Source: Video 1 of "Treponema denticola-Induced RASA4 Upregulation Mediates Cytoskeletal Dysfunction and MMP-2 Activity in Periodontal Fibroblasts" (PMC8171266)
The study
The authors culture primary human periodontal ligament (PDL) cells from extracted teeth, expose them to the oral spirochete Treponema denticola, a periodontal pathogen, and study the actin cytoskeleton, cell adhesion and matrix-degrading enzyme activity.

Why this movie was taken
It is part of the live imaging of actin in PDL cells with bacteria (50 per cell) or control medium without bacteria. The file carries no label, so it is unsure which condition is shown, or whether both are joined. SiR-Actin (F-actin) is cyan and Hoechst (nuclei) is blue; bacteria, if added, were pre-stained with the DNA dye Syto 9, assigned green. One field is shown between dark side bars. Scanning confocal, 20x; images were taken every 15 min for 24 h. The file has more distinct frames than that schedule gives for one recording, so time per frame is uncertain. No clock or scale bar is visible in the frames supplied.

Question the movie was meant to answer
How do actin fibres, cell shape and cell attachment behave over the recording, and does anything change?

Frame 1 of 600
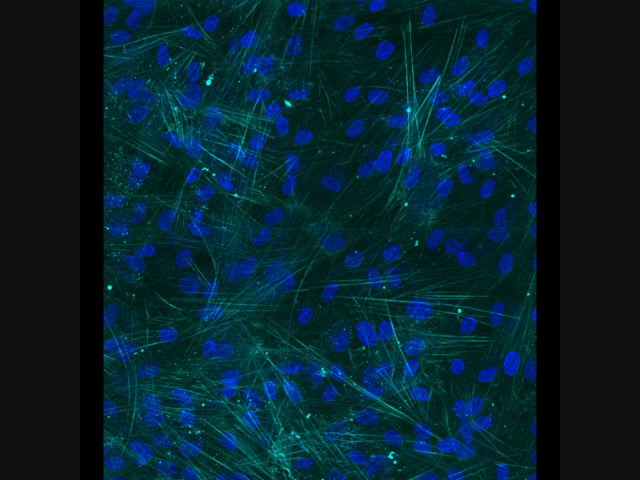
Periodontal ligament cells are the fibroblast-like cells that hold a tooth in its socket. They bear load by pulling on collagen matrix through stress fibres, bundles of F-actin crosslinked by α-actinin and contracted by myosin II, which end at integrin-based focal adhesions. Tension and adhesion sustain each other, so a pathogen that cuts matrix or adhesion proteins, or disturbs Rho signalling, should show up as fibres shortening, fraying or vanishing, and cells retracting. *T. denticola* carries the surface protease dentilisin, linked in other work to matrix disruption (PMC8167434), and an outer sheath protein that rearranges actin in fibroblasts (PMC3161991).

At the start the cells form a crowded, well-spread, apparently attached layer. Their nuclei are smooth ovals, some overlapping, so cells probably lie partly over one another, and I see no clearly condensed or fragmented ones. SiR-Actin marks long, straight stress fibres, parallel within a bundle but differently oriented between neighbourhoods, which suggests locally aligned cells under tension. Fibres are sparse around some nuclei; those cells may be less contractile, or their basal fibres may lie outside the confocal plane. Bright actin-probe specks could be actin aggregates, cell debris or clumped dye.

No Syto 9 signal is resolved, whereas the companion movie of the same experiment shows it strongly in and around many cells from its first image. This field is therefore probably the bacteria-free control, although the file is unlabelled.

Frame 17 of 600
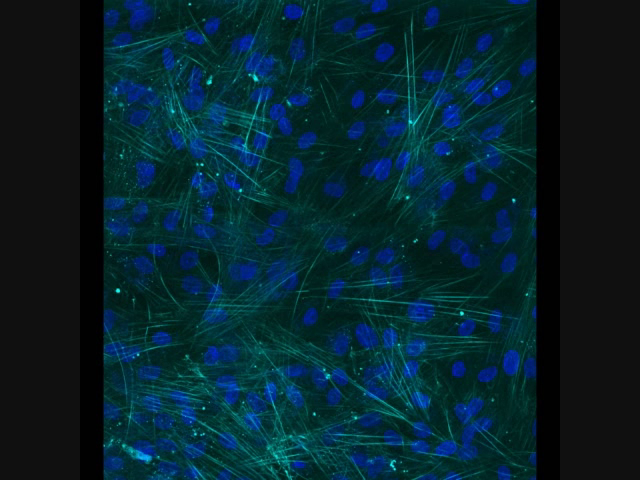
The layer stays attached and contractile while individual stress fibres are remodelled. Most nuclei keep their neighbours and smooth oval shape, shifting only slightly, and the long parallel bundles below the centre persist, so adhesions there are probably still holding tension.

The clearest change is in the V-shaped pair of bundles among the upper-right cells: the upright arm survives, while the bright oblique arm shortens stepwise toward the junction. A bundle that loses an end anchor, or is severed, recoils under myosin II tension, but gradual shortening fits slow adhesion release or disassembly better than a sudden snap. Fuzzy actin patches near the centre also fade, through turnover or a small focus change.

Near the lower left edge, an elongated body positive for both SiR-Actin and Hoechst appears partway through and remains, possibly a contracting or dying cell, or cell remains settling there. One such body and one lost bundle fit ordinary turnover, and there is still no distinct Syto 9 signal.

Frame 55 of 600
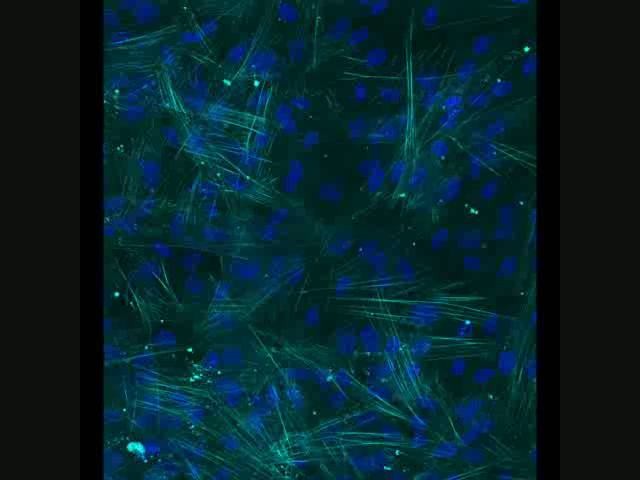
The layer is exchanging individual stress fibres while keeping its overall attachment and tension. In the upper-right V, the last of the oblique arm disappears into the junction, while the upright bundle stays straight and its two strands come to lie closer together. A new fibre, nearly perpendicular to it, forms nearby and persists. Loss beside assembly suggests that actin is being rebuilt along new lines of pull, rather than failing everywhere. The long bundles right of centre persist, and those below them become more distinct.

Left of centre, the curved fibres bordering a small dark gap fade or straighten, probably as cells shift over it or their adhesions move.

The lower-left SiR-Actin body changes from elongated to compact and rounded, with specks around it, and draws off the nucleus it had overlain. The compact body itself now shows little Hoechst, while a small, intense Hoechst piece lies beside it. This favours a dying cell whose actin and chromatin are coming apart, over whole-cell detachment. I see no wider retraction. The thinner actin weave and softer nuclei in the centre cannot be read as real loss, because compression erases fine detail late in the interval. Distinct Syto 9-stained bacteria are still not identifiable.

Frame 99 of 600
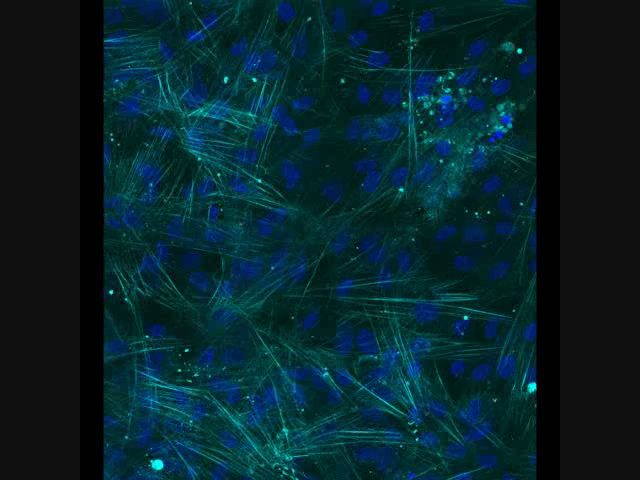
At least one cell, probably two, in the upper-right group appears to be dying by apoptosis while the surrounding layer stays attached. The first nucleus, already brighter with Hoechst and speckled at the last note, shrinks to a small, intense oval and becomes surrounded by granular, then bleb-like SiR-Actin bodies that scatter outward. A neighbour forms a bright actin patch; later, small intense Hoechst pieces lie there, favouring chromatin condensation and fragmentation over division. Caspases probably drive both changes, with ROCK-activated myosin producing the blebs; in other cells, caspase-cleaved ROCK1 does this (PMC11139034).

Thin fibres across this area give way to grainy actin, and the adjacent upright bundle thins and loses its splayed lower strands, perhaps because its anchorage is changing. Most nearby nuclei remain smooth ovals. Left of centre, fibres now fan from a clearer focus, so living cells still organise tension.

The lower-left body becomes rounder and shifts, supporting a loose dead cell or debris. The granules show the actin probe without added Syto 9, so nothing here ties bacteria to these deaths, and their cause is unknown.

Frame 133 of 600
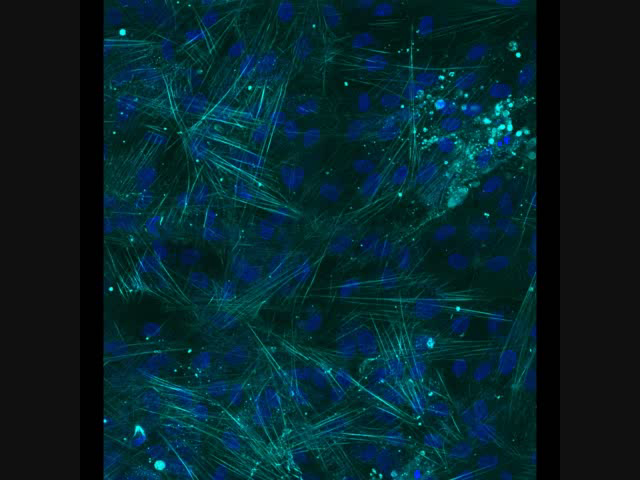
The apoptotic death in the upper-right group moves into its breakdown phase, while neighbouring cells keep or rebuild their stress fibres. SiR-Actin-positive blebs first ring the small, intense Hoechst pieces, then swell and spread as separate bodies. This order supports an apoptotic cell breaking up; division would give two organised chromatin masses. The grainy actin sheet beside it gathers into a rounded lump at its lower end, probably because actomyosin is collapsing as adhesions fail.

Beside and perhaps beneath this sheet, fine parallel fibres become clearer, and oblique fibres appear next to the thinning upright bundle. Survivors may be taking up load or spreading into vacated space, although removal of overlying material could simply expose them. Nearby nuclei stay oval, so death has not swept through the group.

A second granular actin patch with an intense Hoechst body appears at the lower edge, probably another dying cell. Left of centre, the fan persists as distinct bundles. Syto 9 remains unidentifiable, so the trigger is unknown.

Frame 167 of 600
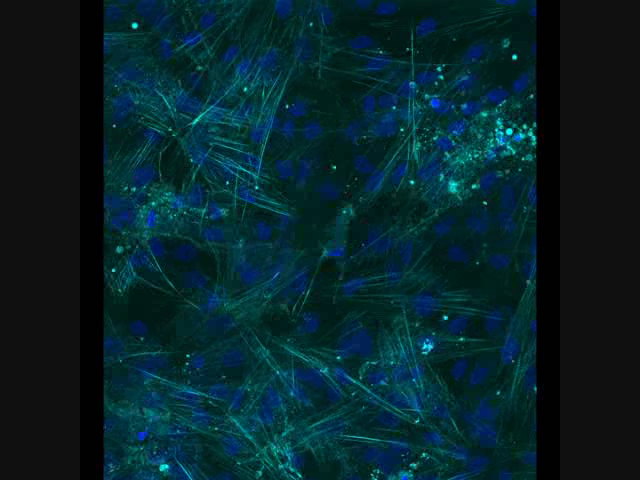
The layer is now losing cells at several separate sites, in more than one way. In the centre, a thinly spread cell abruptly lets go: its faint actin weave vanishes as a bright, crumpled SiR-Actin body with a nucleus appears, all between two successive images, then dims and shifts along a surviving thin strand. Failure of adhesions under myosin tension would explain this speed better than gradual fibre disassembly. The darker gap left behind supports retraction, though compression blurs the body's final shape.

At the left edge, actin becomes granular around a nucleus that ends small and intense with Hoechst, resembling the earlier upper-right death. Nearby gaps widen with curved actin borders, probably neighbours under tension at newly freed edges. In the upper-right remains, many large blebs give way to finer granules, while the rounded lump at the lower end of the actin sheet shrinks to a smaller, brighter spot. Actin drawing together there supports continued actomyosin collapse.

Many bundles persist, so attachment fails cell by cell. Scattered deaths now make ordinary turnover less convincing. Without identifiable Syto 9, light damage, probe toxicity and culture stress are more likely causes than bacteria.

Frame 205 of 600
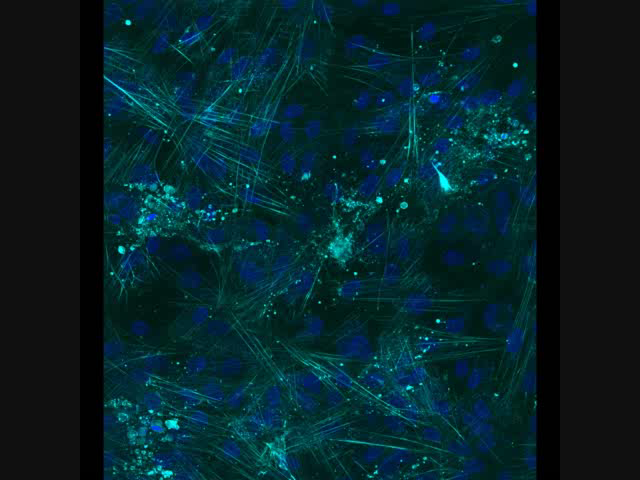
Cell death is appearing at further separate sites while survivors go on bundling actin. The central cell that let go does not respread: its smooth body rounds up, then becomes a ragged, granular SiR-Actin mass, with specks scattering along former attachment strands. Retraction was therefore probably the first visible step of its death. The oblique fibres above it fade, consistent with lost anchorage.

At the left edge, granules swell into blebs around a condensed nucleus, with small Hoechst fragments nearby. A lower-left cell follows: its nucleus condenses, then rounded actin bodies fill the space around it, so the same breakdown recurs.

Beside the upper-right remains, the compact spot left by the shrinking lump abruptly becomes an intense, tapered wedge. Further actomyosin collapse, still held at one anchor, would produce this shape, though a retracting neighbour is possible.

Straight bundles strengthen at the upper-left edge, and the upright bundle's lower strands sharpen, so survivors remain anchored and contractile. Syto 9 remains unidentifiable, leaving the cause open.

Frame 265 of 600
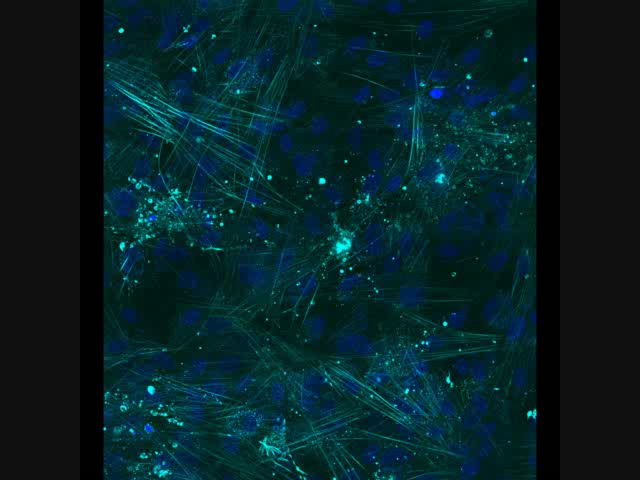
Deaths that began earlier now move into compaction and clearance, and survivors gather actin into stronger bundles. Beside the upper-right remains, the tapered wedge abruptly loses its tail and becomes a small, rounded SiR-Actin remnant that then persists. Its last anchor probably gave way, so that it recoiled or mostly floated off. The central dead cell draws in more slowly to a small, bright core as its surrounding specks thin out.

In the upper-right and lower-left remains, large blebs shrink or disappear, leaving sparser granules; they may be disintegrating, drifting away or being engulfed by neighbours. Fine straight fibres show through the upper-right debris, either newly spread or simply uncovered. Near the upright bundle, the condensed nucleus of the first upper-right cell to die stands out as a round, intensifying Hoechst body. It remains in one piece, unlike its neighbour's, while living nuclei dim.

The upper-left cells brighten and align their fibres, while the upright bundle thins in its upper reach but keeps splayed lower strands, so survivors still hold tension. Syto 9 remains unidentifiable.

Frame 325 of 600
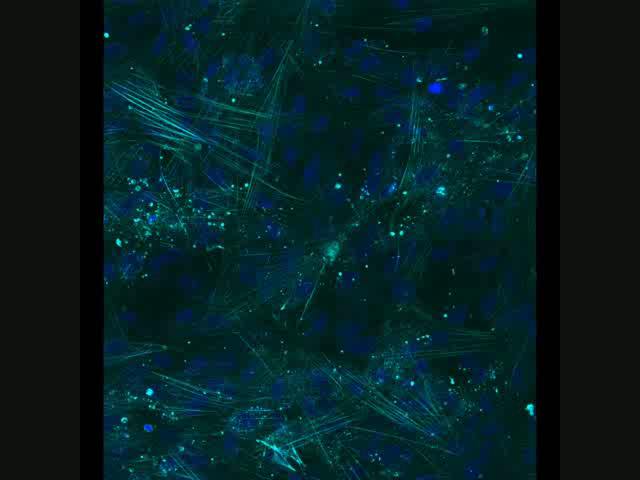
Dead cells are now leaving the layer, while the fibres of survivors thin out in places. The central dead cell's bright SiR-Actin core disappears early and abruptly, probably because it floated off. It leaves a dim, granular patch with fine fibres fanning from it, perhaps its adhesive footprint or a cell beneath. This patch then draws in slowly to a small knot on one taut strand, so some contraction probably continues there.

Near the lower edge, a branched actin body that was already dense sharpens into tapered arms and brightens briefly, which suggests a cell pulling in against its last anchors. Below the upright bundle, granular actin appears and bright specks later collect around a nucleus, possibly another early death.

The blebs in the left and lower-left remains thin out around persisting condensed nuclei. The intense upper-right nucleus, left by the first apoptotic cell, stays compact and in one piece, so cell breakdown there did not require nuclear fragmentation. Upper-left bundles still hold straight lines, but fibres toward the right edge fade; bleaching or focus could contribute, since living nuclei have lost about two-thirds of their Hoechst signal. Syto 9 remains unidentifiable.

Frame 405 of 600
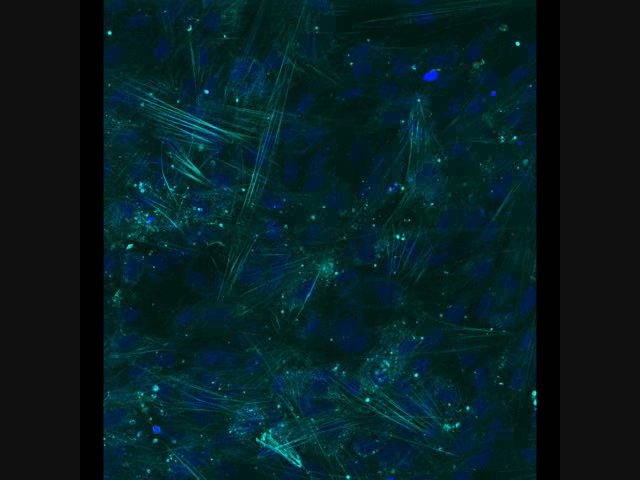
The survivors are now rebuilding stress fibres along new axes as the remains around them clear. In the upper left, the steep bundle brightens and comes to reach farther down into the dark gap, while the oblique fibres crossing it fade and a short new bundle forms below them. Survivors have probably shifted their adhesions and line of pull after neighbours were lost. A bundle also appears near the right edge, so my earlier fading there was not general actin loss.

The upright bundle changes from a strand into a fan narrowing to one upper focus, and the rounded actin remnant below it dims and disappears. Blebs thin out in the left and upper-right remains, leaving small condensed Hoechst bodies.

Near the lower edge, the branched body's arms merge into a compact, striated wedge that stays put, so it contracts without yet detaching. The lower-right granular patch thickens around a nucleus, possibly another early death. The intense upper-right nucleus remains unfragmented, and Syto 9 remains unidentifiable.

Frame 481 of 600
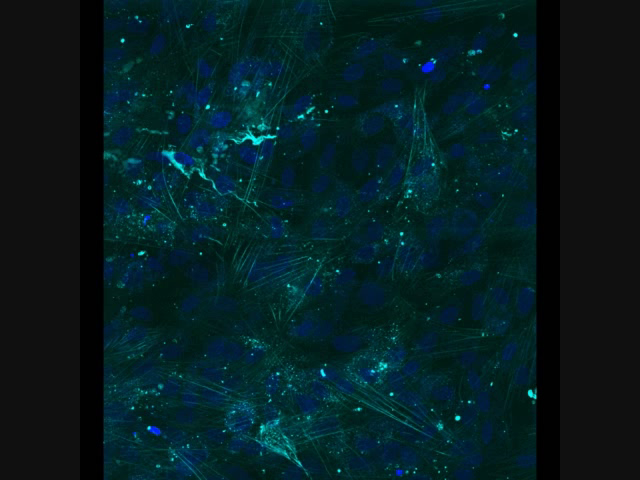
The strongest bundles in the layer, in the upper-left cells, fail abruptly after a long period of tension. The short lower bundle first lengthens toward the long steep one, while the broad oblique bundle stays straight but dims slightly. Both then collapse almost at once into crumpled, intense SiR-Actin ribbons with scattered beads. Straight fibres that buckle this way have lost their anchors, so adhesions or the matrix beneath probably gave way under myosin tension; gradual depolymerisation would not leave dense, wavy actin. A brief actin haze may be a cell body lifting out of focus or its leaking contents. Thick bundles there were therefore not the sign of secure survival I took them for.

Smooth oval nuclei stand out beneath, probably uncovered neighbours, and part of the steep bundle stays taut. In the centre, a fan of fibres sharpens as the knot fades, supporting a living cell underneath. The lower-edge wedge loosens but keeps its tail. Syto 9 remains unidentifiable, so the trigger is still open.

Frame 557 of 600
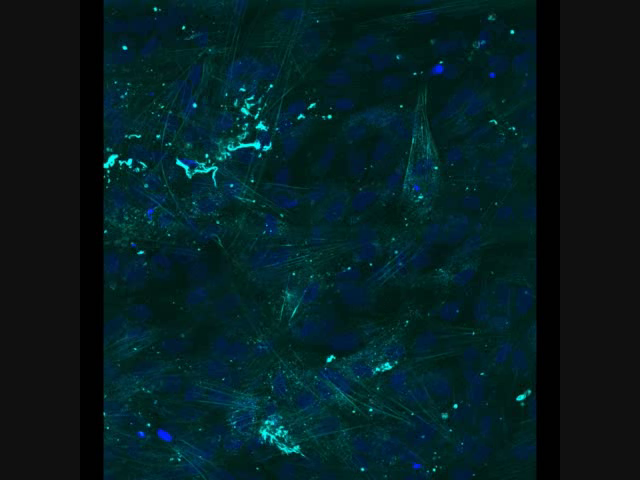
The cells that lost their grip are not recovering, and their actin is condensing into inert remnants while survivors re-lay fibres around them. In the upper left, the crumpled SiR-Actin ribbons quickly brighten and bead, and the lower ribbon's long tail breaks and draws up into a short hook. After that they barely move, so their contraction is probably spent. SiR-Actin is jasplakinolide-based and can stabilise filaments, which may help the remnants persist. Similar dense bodies build up early at the left edge.

The lower-edge wedge stays tapered at first, then abruptly breaks into bright clumps that settle as a granular mass. Its long pull therefore ended in collapse, probably death. The lower-right granular patch also concentrates into a compact body.

The central fan, which I took as support for a living cell, loses most of its steep fibres, leaving flatter ones: realignment or weakening. A short oblique bundle forms below the narrowing upright fan, so some cells still build tension. Syto 9 remains unidentifiable.

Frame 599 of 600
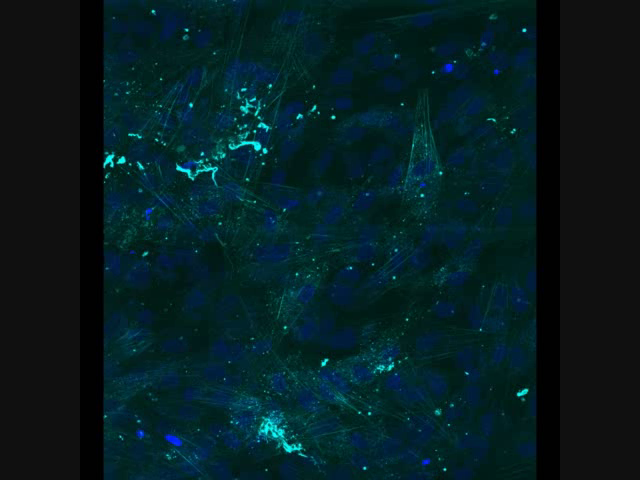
The layer ends still attached, with survivors taking down some stress fibres and building others. Of the two short, steep fibres in the centre, one draws down over a few frames to a bright spot at its lower end, which then dims to a dot, while its partner thins but stays straight. One anchor probably slipped while the other held. The bundles beside the lower-edge granular mass and to its right fade gradually, but steep parallel fibres appear near the right edge and oblique ones sharpen below the upper-left ribbons, so some assembly continues amid the loss.

The SiR-Actin remnants hardly change, supporting spent contraction. The intense upper-right nucleus, left by the first apoptotic cell, becomes smaller and shifts, as expected of a loosely held dead remnant.

Overall, detachment and death occurred cell by cell, without synchronous actin collapse. The companion movie, with strong Syto 9, loses far more of its layer and opens large bare areas. This Syto 9-negative field therefore probably records the background loss of the control, from light damage, probe toxicity or culture stress, and gives no evidence that *T. denticola* caused these deaths.

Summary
Periodontal ligament cells stay spread by pulling on adhesions through myosin-loaded stress fibres. Tension helps keep adhesions strong, but pulls a cell in when they fail. The file shows about 80 successive images, each held for about 7.5 frames. At the stated 15 min per image that is about 20 h, or 2 min per frame; if it spans the full 24 h, the interval is nearer 18 min.

At frame 1 the layer is crowded, with long straight fibres and smooth oval nuclei. Until about frame 55, cells mainly exchange individual bundles, although one lower-left cell is already breaking down. By frame 99, SiR-Actin blebs mark probable apoptosis of two upper-right cells: one nucleus condenses in one piece and its neighbour's fragments. A central cell retracts within one image by frame 167 and becomes a granular mass by frame 205, when left and lower-left cells are also blebbing. Remains then thin out while survivors build new bundles, clear at frame 405. Upper-left bundles collapse within one image between frames 458 and 466, and the lower-edge wedge breaks up between frames 525 and 533.

At frame 599 dense actin remnants lie among far fewer straight fibres. The area of fibre-like actin stays near 21 to 23% of the field until frame 263, then falls to about 9%. Bleaching, focus and compression may exaggerate this. Living nuclei lose about two-thirds of their Hoechst signal by frame 325, but little afterwards, while fibres continue to thin.

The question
Mostly answered for this field. Actin, shape and attachment clearly change: stress fibres remodel from early on, some cells retract or bleb (frames 99, 167 and 205), and strong bundles later crumple (frame 481). Roughly 150 to 170 nuclei are detectable throughout, a rough count that includes some dead ones, and some survivors keep or rebuild taut fibres (405, 599), so the layer does not detach wholesale.

The condition is probably the bacteria-free control. No Syto 9 signal is resolved here, whereas the companion movie shows it in and around many cells, with collapsed actin from its first image and wide bare areas later. The file is unlabelled and one field per condition is not a measured effect. The deaths here probably reflect light damage, probe toxicity or culture stress, which this movie cannot separate. In other work, SiR-Actin was toxic to one human cell line but not another (PMC12684325).

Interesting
First, the broad upper-left bundle brightens until about frame 256, dims by about a quarter up to frame 451, then collapses within one image together with a shorter bundle formed later beneath it. Slow weakening may thus precede sudden failure, although fading of the probe could also dim it. I am confident of the sequence but not of the cause. Traction force microscopy with labelled paxillin, with and without the myosin inhibitor blebbistatin, would test whether adhesions weaken before force is lost.

Second, cells seem to be lost by two routes: blebbing around condensed nuclei (frames 99 and 205), and sudden retraction before any visible fragmentation (frame 167). The second could be anoikis, death caused by lost adhesion; I am moderately sure the order differs. A live caspase-3/7 reporter with an adhesion marker, plus caspase inhibition, would show which comes first.

Third, survivors form new bundles or fans near lost cells (frames 133 and 405), perhaps taking up load or spreading into freed matrix. I am unsure, since overlying actin may simply have cleared. Ablating single cells in a mosaic-labelled layer, imaged as z-stacks, would separate assembly from uncovering.

